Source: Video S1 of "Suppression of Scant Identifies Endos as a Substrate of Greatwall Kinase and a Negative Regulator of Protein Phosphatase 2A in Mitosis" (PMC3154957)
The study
The authors use fly genetics and RNAi in cultured Drosophila cells to examine how Greatwall kinase, the small phosphoprotein Endos, the phosphatase PP2A and Polo kinase relate to one another in mitosis.

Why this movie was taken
It is the control for a companion movie of a cell depleted of Endos by RNAi. It shows a live cultured DMEL cell, not depleted of Endos (the methods describe the control cells as untreated), stably expressing GFP-Cid (green; Cid is the Drosophila CENP-A and marks centromeres) and β-tubulin-mRFP (red; microtubules). Single panel, 200 by 200 pixels, 36 frames. Imaged on a spinning-disc type confocal scanner (UltraVIEW RS) with a 100× objective, 10 z slices about 1 µm apart. The methods give one image every 2 min for control cells; no clock or scale bar is visible in the first and last frames, and it is not stated that every time point is in the file.

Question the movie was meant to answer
How do the centromere and microtubule signals change in position, shape and brightness over time in a control cell, and when?

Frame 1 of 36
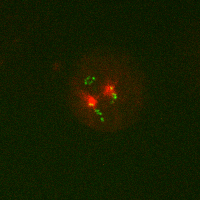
This cultured Drosophila cell is entering mitosis, and it must build a bipolar spindle that attaches each pair of sister centromeres to opposite poles. β-tubulin-mRFP reports microtubules and GFP-Cid reports the centromeres, where kinetochores assemble to capture those microtubules. Normally, Cdk1 and Polo drive centrosome maturation and chromosome condensation. In work on other systems, Greatwall phosphorylates Endos, which then inhibits PP2A-B55, so that Cdk1 substrates stay phosphorylated until exit. This cell keeps its Endos, so it sets the normal course and timing against which the depleted cell can be judged.

The cell is probably in late prophase or very early prometaphase. Its two centrosomes have already separated and each nucleates a dense aster, one stronger than the other, but no spindle joins them yet. Most of the tubulin-mRFP outside the asters is a faint haze filling the rounded cell, consistent with a large unpolymerised pool. The centromeres lie in several groups, one a small ring away from both asters and others beside or overlapping them, with no shared plate. Overlap with an aster need not mean attachment, since the z slices may be projected together. Without a nuclear envelope marker, I cannot tell whether the envelope has broken down.

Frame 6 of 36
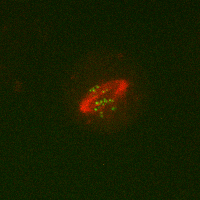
The cell has entered prometaphase and converts its two asters into a bipolar spindle. Through frame 4 the asters stay a similar distance apart while the centromere groups loosen and spread, consistent with late prophase and ongoing condensation. In frame 5 microtubules arc between the asters, and by frame 6 dense bundles join two poles nearly twice as far apart. If frames are 2 min apart, this fast step takes only a few minutes. Its abruptness suggests that the nuclear envelope has become permeable: in fly S2 cells prometaphase begins when gaps in the envelope near the centrosomes let astral microtubules in, while much of the envelope persists (PMC6003134). Motor sliding of antiparallel microtubules probably drives the poles apart, though tilting of the spindle into view could contribute.

The tubulin haze dims by roughly a fifth from frame 4 to 6 while the cell's total tubulin signal rises, which fits recruitment of free tubulin into polymer better than bleaching. Centromeres now gather beside and between the bundles, but some lie outside and none form a plate across the axis, so congression is incomplete and attachment remains unproven.

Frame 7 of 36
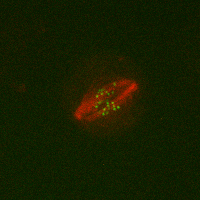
The cell is lengthening its spindle while its chromosomes begin to congress. The poles move apart by about another fifth to a quarter of their separation, so the spindle is still growing, though less abruptly than when it formed. Kinesin-5 sliding of antiparallel microtubules probably drives this, as in other fly spindles, but a change in tilt could still add to it. Tubulin-mRFP is now less concentrated at the poles and runs further along the bundles, consistent with polymer extending toward the chromosomes.

The centromeres, which lay mostly nearer one pole with several outside the bundles, now occupy a broad band across the middle third of the spindle. One strong bundle runs from a pole to a centromere cluster and fades there, suggesting a kinetochore fibre. Chromosome capture, with motors such as CENP-meta, the reported fly CENP-E homologue (PMC4058087), probably helping, could produce this inward movement. The band is still too loose for a metaphase plate, and sister pairs cannot be assigned reliably, so biorientation remains unproven.

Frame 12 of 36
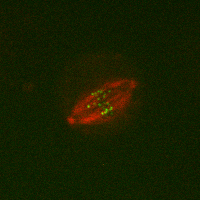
The cell has reached late prometaphase and is holding a spindle of nearly constant length while its chromosomes align. The poles separate by roughly another tenth by frame 8 and then stay about that far apart, suggesting that outward sliding is now balanced by inward forces and by microtubule loss at the poles. Most centromeres tighten around the equator by frames 9 and 10. Stronger tubulin-mRFP bundles run from the poles and weaken near the centromere groups, as expected of maturing kinetochore fibres.

Alignment is not one-way. From frame 10 a centromere, then in frame 11 a clear pair, lies well out of the band toward one pole; by frame 12 what is probably the same pair is moving back. The two spots may be sisters of one chromosome that is correcting its attachment or oscillating. Such a straggler could keep the spindle checkpoint active. No coordinated separation toward both poles is visible, so anaphase has not begun.

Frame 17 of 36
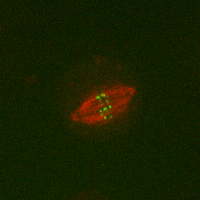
The cell has reached metaphase and is holding its chromosomes at the equator. The straggling centromere seen in frame 12 is back in the band by frame 13, and from then on the GFP-Cid spots form a narrow plate across the spindle. In frames 15 and 17 many spots lie in two loose rows, one facing each pole, as expected if sister kinetochores are bioriented and under opposing pull, though individual pairs remain uncertain. The plate persists through frame 17, roughly 8 min if frames are 2 min apart. The spindle checkpoint is probably still restraining APC/C, or has only just been satisfied, since the rows do not separate.

The poles stay about as far apart until frame 15, then end roughly a tenth closer; slight shortening or tilt could explain this. Bright polar tubulin spots sometimes sit just beyond the fibre ends, suggesting that centrosomes are loosely tethered to the spindle body, as is known in cultured fly cells.

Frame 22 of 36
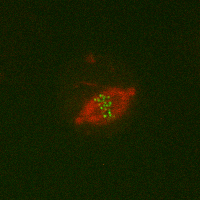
The cell remains in metaphase, its plate held at the equator for about another 10 min if frames are 2 min apart. The GFP-Cid spots shift between frames and the band loosens a little from frame 20, but no two sets part toward the poles, so anaphase has not begun. The spots' rearrangement fits bioriented kinetochores oscillating as their fibres grow and shrink. Cohesin presumably still holds sisters together, with APC/C not yet active enough to trigger its cleavage; whether the checkpoint is still signalling cannot be read from these markers.

The spindle keeps nearly the same size, ending only about 4% shorter and no wider, so polymer growth, sliding and loss at the poles must be close to balance. This near-constant length is the long pre-anaphase steady state known from fly S2 cells (PMC3080273). Tubulin-mRFP knobs at both poles again suggest loosely attached centrosomes. A thin microtubule bundle becomes clear outside the spindle in frame 22, unconnected to either pole in view; it may be astral or cytoplasmic. A small rounded tubulin-mRFP body, visible near the cell edge since about frame 15, persists through this interval; it could be a cortical bulge or a fragment on the cell.

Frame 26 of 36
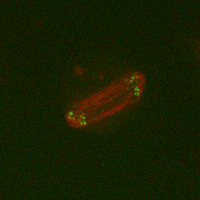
The cell has entered anaphase: its sister centromeres part and travel to opposite poles. The plate still holds in frame 23; two rows are perhaps beginning to separate in frame 24, and by frame 25 they are clearly apart. The rows stay orderly, with no obvious laggard, supporting the earlier inference of biorientation. APC/C has presumably triggered securin and cyclin B destruction, freeing separase to cleave cohesin.

Separation then accelerates, the gap growing about fourfold by frame 26. Centromeres approach the spindle ends, indicating anaphase A, probably through depolymerisation at both ends of kinetochore fibres. The spindle also lengthens by roughly a fifth from frame 25 to 26, indicating anaphase B, probably by interpolar sliding. If frames are 2 min apart, this is fast.

The tapered poles become blunt caps while long microtubules still join the two sets, a likely precursor of the central spindle. Falling Cdk1 activity and rising PP2A-B55 activity probably permit this reorganisation. No furrow pinches the spindle yet.

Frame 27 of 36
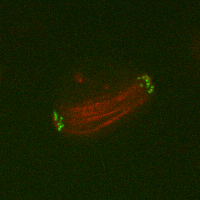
The cell is in late anaphase, finishing chromosome-to-pole movement while it keeps elongating the spindle. The gap between the two centromere sets grows by nearly half, but the spindle ends move apart by only about a fifth. Both anaphase A and B therefore contribute. The GFP-Cid spots, scattered at each end in frame 26, are now packed into narrow groups against the poles with no laggard between them, so segregation looks complete and even.

Tubulin-mRFP thins to a slim rim behind the centromeres, as expected if kinetochore fibres have mostly depolymerised. The remaining polymer lies between the sets as long bundles that are stronger midway and fade toward the chromosomes. This fits a maturing central spindle, in which Feo (the fly PRC1) and centralspindlin probably crosslink and slide antiparallel microtubules as Cdk1 phosphorylation is reversed. The bundles bow outward, perhaps because elongating microtubules push against poles nearing the cortex. The array is still widest around its middle, so no furrow is compressing it yet.

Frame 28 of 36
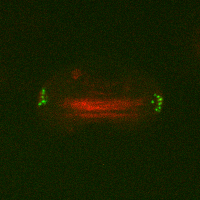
The cell is passing from late anaphase toward telophase, remodelling its spindle into a compact central spindle and starting to furrow. The two centromere sets move apart by only about another fifth, less than over the previous interval. They already lay against the poles, so this is mostly anaphase B, probably driven by antiparallel sliding in the midzone. The whole axis also swings by roughly 25°. The rounded tubulin-mRFP body near the cortex keeps its bearing from the spindle centre, so the spindle probably turned inside the cell, and is not yet firmly anchored.

The bowed bundles straighten and draw into a band at least a third narrower, with stronger tubulin-mRFP. Its ends now stop short of both centromere sets, as expected if microtubules are lost near the chromosomes while Feo and kinesins bundle the overlap. Straightening fits relief of compression as the cell elongates. The tubulin haze is now peanut-shaped, shallowly indented at the equator on both sides to about four-fifths of the lobe width. This is the first sign of a cleavage furrow, though it lies too far from the bundles to be squeezing them directly and no midbody is visible. The GFP-Cid groups stay tight, with no laggard.

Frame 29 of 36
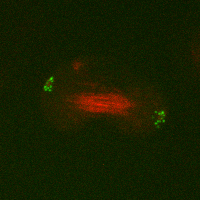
The cell has stopped moving its chromosome sets apart and is entering telophase, compacting its central spindle as a lopsided furrow cuts in. The distance between the two centromere groups barely changes, so anaphase B has essentially ended, although a change in tilt could hide a little movement. The midzone microtubules shorten by roughly 15–20% and the separate bundles merge into one lens-shaped array with tapered ends, probably through loss of their outer ends while Feo and kinesins hold the overlap.

The line joining the centromere groups swings by about another 15°, but the array turns less, leaving both groups off its axis. The chromosomes are therefore only loosely coupled to the midzone. Each GFP-Cid group now looks ring-like around faint tubulin-mRFP, perhaps centromeres clustered around a centrosome.

The cytoplasmic haze forms two lobes with a clear notch on one side, which has deepened until it lies close to the midzone's flank. The opposite cortex is still well away from the array and only slightly indented. Furrowing is therefore asymmetric, as could happen if Rho1, activated through centralspindlin and the RhoGEF Pebble, acts sooner or more strongly where the cortex is nearer the midzone.

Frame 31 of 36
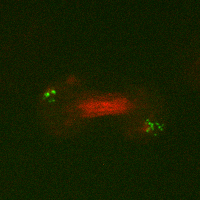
The cell is moving through telophase, compacting its midzone and deepening its furrow while the chromosome sets stay segregated. The centromere groups come about 7% closer in two similar steps. This agrees with anaphase B being over, and slight relaxation or tilt could explain the approach. The midzone loses roughly a tenth of its length and its tapered ends become blunt, probably as microtubules outside the crosslinked overlap depolymerise. It narrows only slightly, so a contractile ring is not yet squeezing it into a midbody.

The notch stays close to the midzone's edge, and by frame 31 the opposite cortex has also drawn in toward the array. The equator is now only about half as wide as the metaphase cell. Ingression thus began mainly on one side and the second side is following. The midzone turns about 10° further from the line between the centromere groups, supporting loose coupling.

The GFP-Cid rings break up: one group gathers into fewer, brighter spots and the other spreads, perhaps as nuclei reform, though overlap and focus matter. The faint tubulin-mRFP within each group strengthens and becomes a distinct patch. Beside the spreading group it shifts to the midzone-facing side. These may be centrosomes regrowing microtubules.

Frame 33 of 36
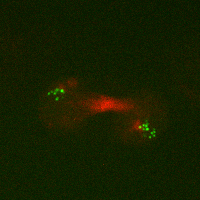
The cell is in cytokinesis, with its furrow probably pressing the central spindle inward, most strongly on one side. The midzone narrows by roughly a fifth and shortens by about a quarter to a third. Its flank on the notched side becomes concave, first in frame 32 and more deeply in frame 33. The tubulin haze keeps two clear lobes either side of a deep notch, with a shallower indentation opposite. Rho1-driven actomyosin contraction is the likely force. Tubulin-mRFP concentrates midway and fades toward both ends, as expected if the crosslinked antiparallel overlap persists while flanking microtubules are lost. The array is still broad, so no midbody has formed.

The centromere groups come about 10% closer, mostly by frame 33, perhaps as the daughters relax and round, though tilt could contribute. GFP-Cid resolves into rounder, separate spots, consistent with chromosomes loosening inside reforming nuclei. The tubulin patch on the midzone-facing side of one group strengthens further, while the one beside the opposite group remains weaker, supporting centrosomal microtubule regrowth at unequal rates.

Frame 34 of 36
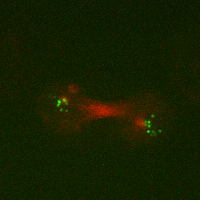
The cell continues cytokinesis and is loosening its central spindle, though no midbody has formed. The midzone's tubulin-mRFP dims by about a fifth at its brightest and spreads, and its ends splay toward both daughter lobes. The flank opposite the notch now curves slightly inward too, giving a shallow hourglass, and the cortex on that side lies close to it. The second side of the furrow therefore now reaches the midzone as well. The patches beside both centromere groups strengthen while the midzone fades, so bleaching alone is an unlikely cause. Microtubule loss outside the crosslinked overlap is more likely, though a focus shift could contribute.

The centromere groups come about 5% closer, and their connecting line swings somewhat under 10° back toward the midzone axis, mainly as one group moves. The daughters may be relaxing or turning. That group's tubulin patch now overlaps a centromere, consistent with a centrosome beside a reforming nucleus. The separate rounded body nearby is the one already seen near the cell edge in metaphase and carried along since, so it is not a new microtubule focus. GFP-Cid spots remain spread, as before.

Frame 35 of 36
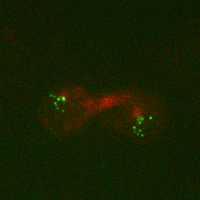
The cell continues a lopsided cytokinesis and appears to bend around its deeper notch. The midzone tilts by roughly 20–25° and, relative to the line joining the centromere groups, shifts away from the notch, so it now arches over it. The outer cortex beside it shifts the same way, so the whole equator seems to bow outward, rather than the midzone alone being pushed against that cortex. This reverses the closer alignment with the centromere axis seen in frame 34. The tubulin-mRFP dims along the arms but keeps a smaller bright focus midway, as expected if flanking microtubules are lost and a crosslinked overlap is retained. It is still too broad to be called a midbody.

The centromere groups come about 7% closer, mainly as one daughter's group and its tubulin patch move inward together. This suggests that the centrosome and reforming nucleus travel as a unit, as the daughters probably round and fold toward the notch. GFP-Cid spots separate further into open arcs, fitting nuclear expansion. The rounded body near the other group blurs but hardly loses brightness, so it has probably slipped in focus rather than dispersed.

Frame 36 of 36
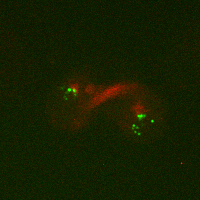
The cell is still in cytokinesis and holds its central spindle as a slim, arched bundle. The midzone narrows only slightly and tilts a further 5–10° or so, still arching over the notch. Its tubulin-mRFP now fills a longer continuous band rather than one central focus, but its total signal does not recover, so polymer is being redistributed or refocused rather than rebuilt. Furrow pressure and crosslinking of the overlap could both keep it slim. The equator remains about half the metaphase width, and no dark midbody gap or separation of the daughters is visible, so the movie ends before abscission.

The centromere groups come about 10% closer. This time the other daughter's group and tubulin patch move inward together, so coupling of nucleus and centrosome now holds on both sides. Several GFP-Cid spots in that group dim, probably by leaving focus. The rounded body nearby sharpens again and moves with them; its identity remains open.

If frames are 2 min apart, this control takes roughly 40 min from spindle assembly to anaphase, close to the 36 min or so from full nuclear envelope fenestration to anaphase reported in S2 cells (PMC1894651), and over 20 min more to reach this point.

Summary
This control cell turns two microtubule asters into a bipolar spindle, aligns its centromeres, segregates them evenly and reuses its microtubules for cytokinesis. Times assume 2 min per frame, with frame 1 at 0 min. Separated asters flank scattered centromere groups at first. Bundles join the poles at about 8–10 min, probably after the nuclear envelope becomes permeable. Captured chromosomes congress, one straggler rejoins at about 24 min, and a plate holds until 44 min. Sister sets part at about 46–48 min. Fibre shortening and spindle elongation then separate them, and outward movement ends by 54–56 min; afterwards the sets come about a third closer together. The remaining microtubules compact into a central spindle. The equator first indents at about 54 min, mainly on one side from 56 min and on both by about 60 min. At 70 min division is incomplete. The markers do not report regulators. From other work, Greatwall and Endos restrain PP2A-B55 during mitotic entry, and relieving that restraint helps exit; the movie fits this order but does not test it.

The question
The movie answers clearly for position and shape, partly for brightness and timing. GFP-Cid goes from scattered groups (frame 1) to a band (frame 7), a plate (frames 13–23), two parting rows (frames 24–26), tight polar groups (frame 27) and looser arcs (frames 33–36). Tubulin-mRFP goes from asters to a spindle (frames 5–6), long anaphase bundles (frames 26–27), a compact midzone (frames 28–31) and a bent, slimmer and fading bundle (frames 33–36), with patches strengthening beside the centromeres from frames 30–31. Its signal shifts from asters and haze into polymer, then into the midzone. The haze stays nearly level from about frame 8 to 20, so strong bleaching is unlikely then, but focus and projection still limit brightness claims; unconfirmed frame spacing limits absolute times. Roughly 40 min from spindle assembly to anaphase, most of it at steady spindle length, matches S2 cells (PMC3080273, PMC1894651), so this metaphase does not look delayed. One cell cannot show the normal range.

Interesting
1. The furrow is lopsided. One side nears the midzone by frame 29, the other only by frames 31–34, and the cell then bends over the deeper notch (frames 35–36). Uneven adhesion or off-centre Rho1 activation could cause this. Confidence is good for the outline, which the tubulin haze shows, and low for the cause. Imaging Rho1 activity, myosin and membrane in many cells would test it.

2. Tubulin patches end beside the centromeres or on their midzone-facing side (frames 31–36), although the spindle poles lay behind them in anaphase (frame 27). A faint focus can be followed at each group in between, sitting within the ring of centromeres in frame 29. This favours centrosomes shifting, or nuclei rotating, over new nucleation sites. Identity is still uncertain. Tracking Centrosomin or γ-tubulin with a nuclear envelope marker would distinguish these.

3. Cytokinesis looks slow. The equator is about half the metaphase width by frame 31 and little narrower by frame 36, with no midbody more than 20 min after anaphase onset, whereas a midbody was shown at 14 min in an S2 example (PMC1894651). The lopsided furrow, imaging stress, cell-line differences or a wrong frame interval could explain this. I am fairly confident in the widths, not in the cause. Longer movies of more cells, at lower light doses and with a myosin marker, would help separate these.

